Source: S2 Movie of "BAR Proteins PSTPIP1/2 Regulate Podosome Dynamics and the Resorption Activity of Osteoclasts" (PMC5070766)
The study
The authors work with multinucleated osteoclasts derived from mouse Raw264.7 cells with RANKL. They deplete the F-BAR proteins PSTPIP1 and PSTPIP2 and some of their binding partners, and ask what these proteins do in F-actin-rich podosomes and in sealing zones, the closed belts of condensed podosomes that osteoclasts form on bone-like surfaces.

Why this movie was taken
It shows an osteoclast treated with siRNA against PSTPIP1 and plated on a hydroxyapatite-coated (bone-mimicking) surface; S1 Movie is the control. The only marker is the mRFP-tagged actin-binding domain of ezrin, delivered by adenovirus, which labels F-actin and so the sealing zones; it is shown in grey, bright where there is more signal. Single panel, widefield time-lapse on an inverted microscope, 1 frame per min, 30 frames (about 30 min). No clock or scale bar is visible in the frames seen.

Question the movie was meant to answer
How do the sealing zones of a PSTPIP1-depleted osteoclast behave over time, in number, position, shape and diameter?

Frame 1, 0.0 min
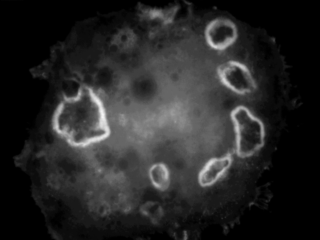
This giant cell is an osteoclast, made by fusion of Raw264.7 precursors, sitting on hydroxyapatite that it treats as bone. To resorb mineral, an osteoclast packs podosomes (actin cores with adhesive surrounds) into a closed belt, the sealing zone. In osteoclasts generally, the belt isolates a patch of mineral beneath a ruffled membrane that secretes acid and proteases. The belts persist only by constant actin turnover, so they can grow, shrink, move, fuse or break down. PSTPIP1 is an F-BAR protein that can link curved membrane to partners such as WASP and PEST-family phosphatases, so its depletion could alter belt assembly, turnover or both.

At the start, the cell maintains six distinct sealing zones at once, because the F-actin reporter concentrates in six separate belts. Four line one flank, a small one lies in the lower interior, and the largest occupies the opposite side, its rim notched and apparently open or thin where it meets a rounded, actin-poor body. Rounded and angular outlines suggest that belts differ in local growth or tension. A faint ring near the lower edge may be a zone assembling or dismantling; one frame cannot tell. Ruffles and fine protrusions show an active cell margin. Whether this multiplicity reflects depletion requires the control.

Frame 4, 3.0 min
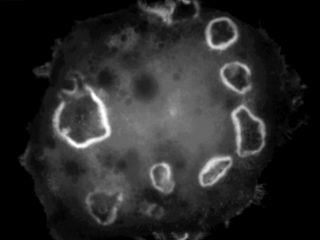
The depleted osteoclast can still start a sealing zone: within three minutes it organises a seventh, weaker actin outline in the lower flank opposite the row of four belts. Only diffuse, patchy F-actin lay there at first; a faint U appears by 1 min and an almost complete, scalloped contour by 2 min, brightening unevenly afterward. Because it emerges already wide and in place, podosomes probably condense along an arc by local actin nucleation, rather than a small ring expanding. The old faint ring near the lower edge stays weak and patchy, so it is not maturing yet.

Meanwhile the largest belt loses F-actin along its notch from 2 min, leaving it open there, while its remaining rim becomes smoother and more intense. Disassembly is therefore local. The small belt pushes a diffuse actin lobe from its lower end, perhaps the start of expansion, and the second belt in the row pulls in its pointed end and rounds up. The other belts hold position, so turnover here remodels segments without moving whole zones.

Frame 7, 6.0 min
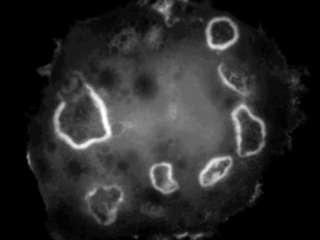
The osteoclast is dismantling a whole sealing zone within about three minutes. The second belt in the row buckles inward and frays on its side facing the cell edge by 4 min; by 5 min that side is scattered F-actin patches, and by 6 min only a thinning arc facing the cell interior remains. The loss is asymmetric and leaves no shrunken ring, so podosomes probably lose actin segment by segment where disassembly outruns nucleation. The rounding I noted earlier was probably the start of this collapse.

Assembly continues elsewhere: the new zone closes its upper contour and brightens, though still unevenly. The small belt's diffuse lobe condenses into a defined corner, supporting local expansion, while the oblong belt gathers F-actin inside its ring, perhaps an early sign of remodelling. The faint ring near the lower edge blurs into a patch, favouring dismantling. The largest belt stays open yet strong elsewhere, so a gap alone does not doom a belt quickly.

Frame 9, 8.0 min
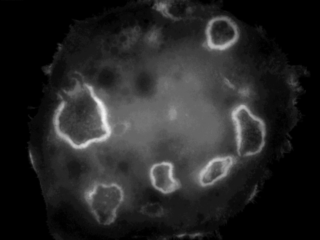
The osteoclast finishes clearing the second belt of the row while another zone is completed at a separate site. The remaining arc thins at 7 min and is only a short F-actin strand and a diffuse patch by 8 min, so partial loss progressed to near-total collapse without the neighbouring belts moving. The newer zone now has an almost continuous rim and loses the actin structure inside its lower part, as if podosomal actin is becoming confined to the belt. The cell therefore keeps roughly the same number of zones by losing one and building another on the opposite side, not by moving a belt. The new zone had begun before the old one collapsed, so it need not be a replacement triggered by that loss.

The oblong belt clears most of its internal actin while its rim survives, so that accumulation was transient remodelling rather than the start of collapse. In the largest belt, diffuse actin builds up across the gap, perhaps an attempt at resealing. A thin actin ring just outside its inner corner may be a coated vesicle. The faint structure near the lower edge regains a ring outline, which weakens my earlier reading of dismantling; it may be a slow or unstable assembly.

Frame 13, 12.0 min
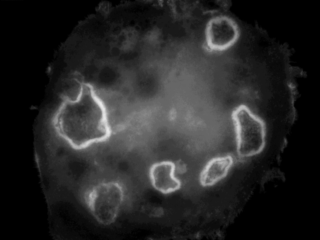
The osteoclast reseals its largest sealing zone while destabilising another stretch of the same belt. The diffuse actin in the gap condenses into a thin curved strand by 9 min, joins the inner rim by 10 min and meets the outer rim by 12 min. The closed belt keeps a deep notch, probably because podosomes assembled around the body lodged there. A gap is therefore repairable, supporting my view that it does not doom a belt. From 10 min, however, the wall facing the cell edge spreads into an outer haze, then splits into thin, frayed strands by 12 min, perhaps the start of local disassembly or rebuilding.

The small belt is expanding on one side. Its indented wall has crept steadily toward the neighbouring oblong belt since the start while the opposite wall stayed fixed, so the space between them is now about twice as wide as at first. Steady creep suggests podosomes form along the outer side as inner ones dissolve, as reported for expanding sealing zones (PMC3230604). A new diffuse actin patch lies outside this wall.

The newer zone matures unevenly: actin thickens along the wall facing the cell edge while the opposite lower wall dims. The collapsed belt's strand is gone, and the faint lower structure reverts to a patch, so it remains unstable. The other established belts largely hold position.

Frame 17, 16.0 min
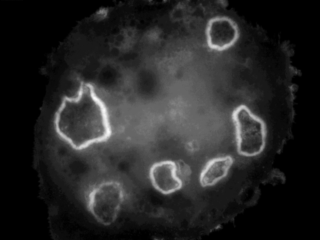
The osteoclast is in a consolidating phase: it repairs its largest sealing zone and gains or loses no established belt. The wall facing the cell edge, frayed at 12 min, draws its strands into one band by about 14 min and is smooth and continuous by 16 min, while the actin patch inside the opposite wall clears. That fraying was therefore rebuilding, not the start of collapse; podosomes probably reassembled along one line as the outer and inner strands turned over. The notch persists.

The oblong belt rearranges its internal strands from minute to minute within a stable rim, so inner actin turns over faster than the belt's outline changes. Beside the small belt's indentation, the diffuse patch spreads and gains fine curved strands, possibly a precursor to further expansion, while the wall itself advances more slowly than before.

A tiny ring-like actin cluster appears at 14 min in the cell interior near the oblong belt, perhaps a nascent podosome group. The newer zone polarises further: its wall facing the cell edge is now almost as bright as an established belt, but its opposite lower wall stays weak and broken. The faint lower structure disperses. From 15 min the thin margin nearest the oblong belt opens a small dark oval with a faint actin rim; it could be a very weak zone or simply thinned cytoplasm.

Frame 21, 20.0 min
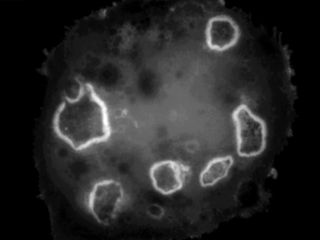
The osteoclast continues to extend its small sealing zone on one side. The diffuse actin beside the indentation condenses into strands from 18 min, and by 20 min the concave wall has moved outward, filled its indentation and become a thicker, partly doubled band while the opposite wall stays put. The wall advances continuously rather than being abandoned for a new one, so podosomes are probably added on its outer side as the inner line turns over. This supports my suggestion that the patch was a precursor to expansion.

The largest belt's repair was not durable. By 19 min its wall facing the cell edge separates from the notch, leaving a thin actin arc hooked around the lodged body, so this junction is a recurrent weak point. The newer zone sharpens its upper and outer rim but frays along its inner wall, so assembly and loss coexist. The unstable lower structure, dispersed at 16 min, re-forms as a small ring by 19 min.

Thin round rings appear again beside the largest belt; they could be actin-coated vesicles, which weakens my nascent-podosome reading of the earlier tiny ring. The dark oval at the cell margin widens severalfold behind a faint, patchy rim, so the edge is remodelling even though the remaining belts hold position.

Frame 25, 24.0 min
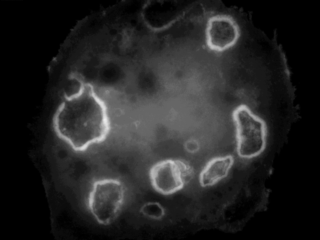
The osteoclast enlarges its least stable actin ring without moving its established belts. The lower ring widens steadily, mostly along one axis, from 21 to 24 min and acquires a sharper rim around an actin-poor centre. This now favours slow assembly of a sealing zone by outward rebuilding, although its earlier dispersal warns that it may not last. The newer zone remains lopsided: its inner wall stays beaded and clearly weaker than the wall facing the cell edge.

The small belt's wall stops advancing and broadens into a band, while the lobe outside it gains curved strands. The largest belt thickens its hooked arc and rounds an angular corner after brief broadening there, but its gap stays open.

At the upper margin, the cell assembles a new actin structure. A faint ring around a dark patch appears at 22 min in the thin cytoplasm and by 24 min has widened into an arc with a brighter inner side. In the control cell of S1 Movie, sealing zones near the edge begin as similar faint rings with dark interiors and widen within minutes, so this is probably an expanding zone, although a hole or vacuole could look alike. The dark oval along the other margin lengthens but its rim stays weak. Rings beside the largest belt come and go within minutes, consistent with vesicles.

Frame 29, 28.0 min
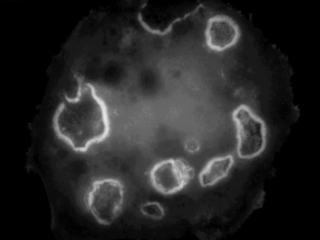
The osteoclast builds up a large actin arc at its upper margin while its established belts stay in place. From 24 to 28 min the arc thickens, brightens by about half and becomes continuous along its formerly faint end, while pushing slightly into the cell. Its origin as a small ring that widened, and its strengthening rim, fit a sealing zone growing at the thin cell edge, much as the control cell of S1 Movie builds edge belts. The area it borders is almost as dark as the cell's surroundings, though, and the field cuts off its outer side, so a concave edge or hole lined with actin remains possible.

The small belt packs more actin strands into its lobe, and by 28 min the wall blurs into them, consistent with gradual expansion by overlapping assembly and loss. The lower ring stops widening and flattens slightly, but its rim keeps gaining F-actin, so it is consolidating rather than failing. The newer zone gains a little actin where its inner wall meets the upper rim; the lower inner wall stays weak. The largest belt loses the curl over the lodged body; its gap persists. The tiny interior ring holds its place, which makes a transient vesicle less likely there.

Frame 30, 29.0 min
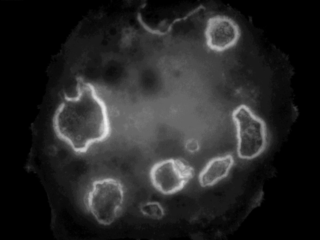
The osteoclast remodels actin within fixed belts to the end. In the small belt, the wall stands out again as a continuous strand, while the lobe compacts into a dense bundle and a narrow break opens where the wall's lower end meets the rim. Wall and lobe still coexist, so this last step of expansion is incomplete. Actin inside the two elongated belts redistributes within a minute beneath nearly unchanged rims, again suggesting faster turnover inside than in the belt.

The upper arc dims slightly and grows a small actin bud on its concave side; one frame cannot show whether it is retreating. The lower ring keeps its rim and fills with internal actin. The newer zone keeps its weak inner wall, and the largest belt remains open at its notch.

Over 29 min, this depleted cell lost one established belt, formed another, built a weaker ring and a marginal arc, and kept five original belts in place. Only the small one widened markedly, by advancing one wall. The control cell of S1 Movie also holds several zones at once, but its belts open, merge, break into arcs and reappear elsewhere within minutes, with large loops spreading at its edge. The contrast fits slower belt dynamics after PSTPIP1 depletion, though these are single cells.

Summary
This osteoclast holds several sealing zones at once, each a belt of podosomal F-actin kept in place by continuous actin turnover. It began with six belts. From 1 to 3 min it assembled a new zone in the lower flank, already wide, from diffuse actin; that zone later became lopsided, strong toward the cell edge and weak on its inner side. From 3 to 8 min the cell lost the second belt of the row, first on the side facing the cell edge, then as a thinning arc. The largest belt opened at its notch by 3 min, resealed by 12 to 16 min, and reopened by 19 min. The small belt expanded on one side: one wall crept outward while the opposite wall stayed put, doubling the distance between them by about 12 min; the wall slowed after that, and strands gathered in a lobe outside it. A faint lower structure dispersed, re-formed as a ring by 19 min, widened until 24 min, and then strengthened without growing. From 22 min an actin arc, probably an expanding zone, grew at the upper margin. Most belts therefore remodelled in place, and loss and repair were local rather than belt-wide.

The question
Largely answered for this cell. It maintained six or seven distinct zones, with one clear gain (1 to 6 min) and one clear loss (3 to 8 min); the weak lower ring, tiny interior ring and upper arc are less certain additions. Position was nearly fixed: no established belts travelled or fused, and after 10 min about three quarters of the belt actin still lay where it had been. Shape changed mainly by local notching, breaking and rounding. Diameter changed little in the upper round, oblong, elongated and largest belts; only the small belt widened markedly (compare 0, 12 and 24 min).

The control cell of S1 Movie behaves very differently. It too holds several zones, so multiplicity is not special to depletion. Its belts, however, merge, break into arcs, vanish and reappear, and spread as large loops at the edge; after 10 frames only about a fifth of its belt actin overlaps the earlier pattern. Two other control cells of the same paper (S6 and S11 Movies) also rearrange more than this one. The comparison suggests that PSTPIP1 depletion stabilises belts and limits their movement, fusion and expansion. With one depleted cell, that needs counts across cells and a rescue.

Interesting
1. The lower ring re-forms where a faint ring lay at 0 min, despite dispersing. The mineral or residual adhesions may mark that site. Moderately sure of the recurrence, unsure of the cause. Image F-actin with an integrin or vinculin marker and map the surface beneath.

2. The largest belt repeatedly opens where it meets the rounded body. That obstacle may strain the belt or exclude podosomes. Fairly sure of the weak point; the body's identity is unknown. Confocal stacks with membrane and mineral labels, plus myosin inhibition, could separate these explanations.

3. The small belt grows by one creeping wall while its opposite wall stays still. Expanding sealing zones are reported to add podosomes at the outer periphery and lose them along the inner rim (PMC3230604); here that cycle seems to run on one side only, and from 20 min the wall broadens without advancing, as if loss lags behind addition. Fairly sure of the one-sided growth; a link to PSTPIP1 is a guess. Photobleach both walls, track individual podosomes at higher resolution, and compare control and rescued cells.

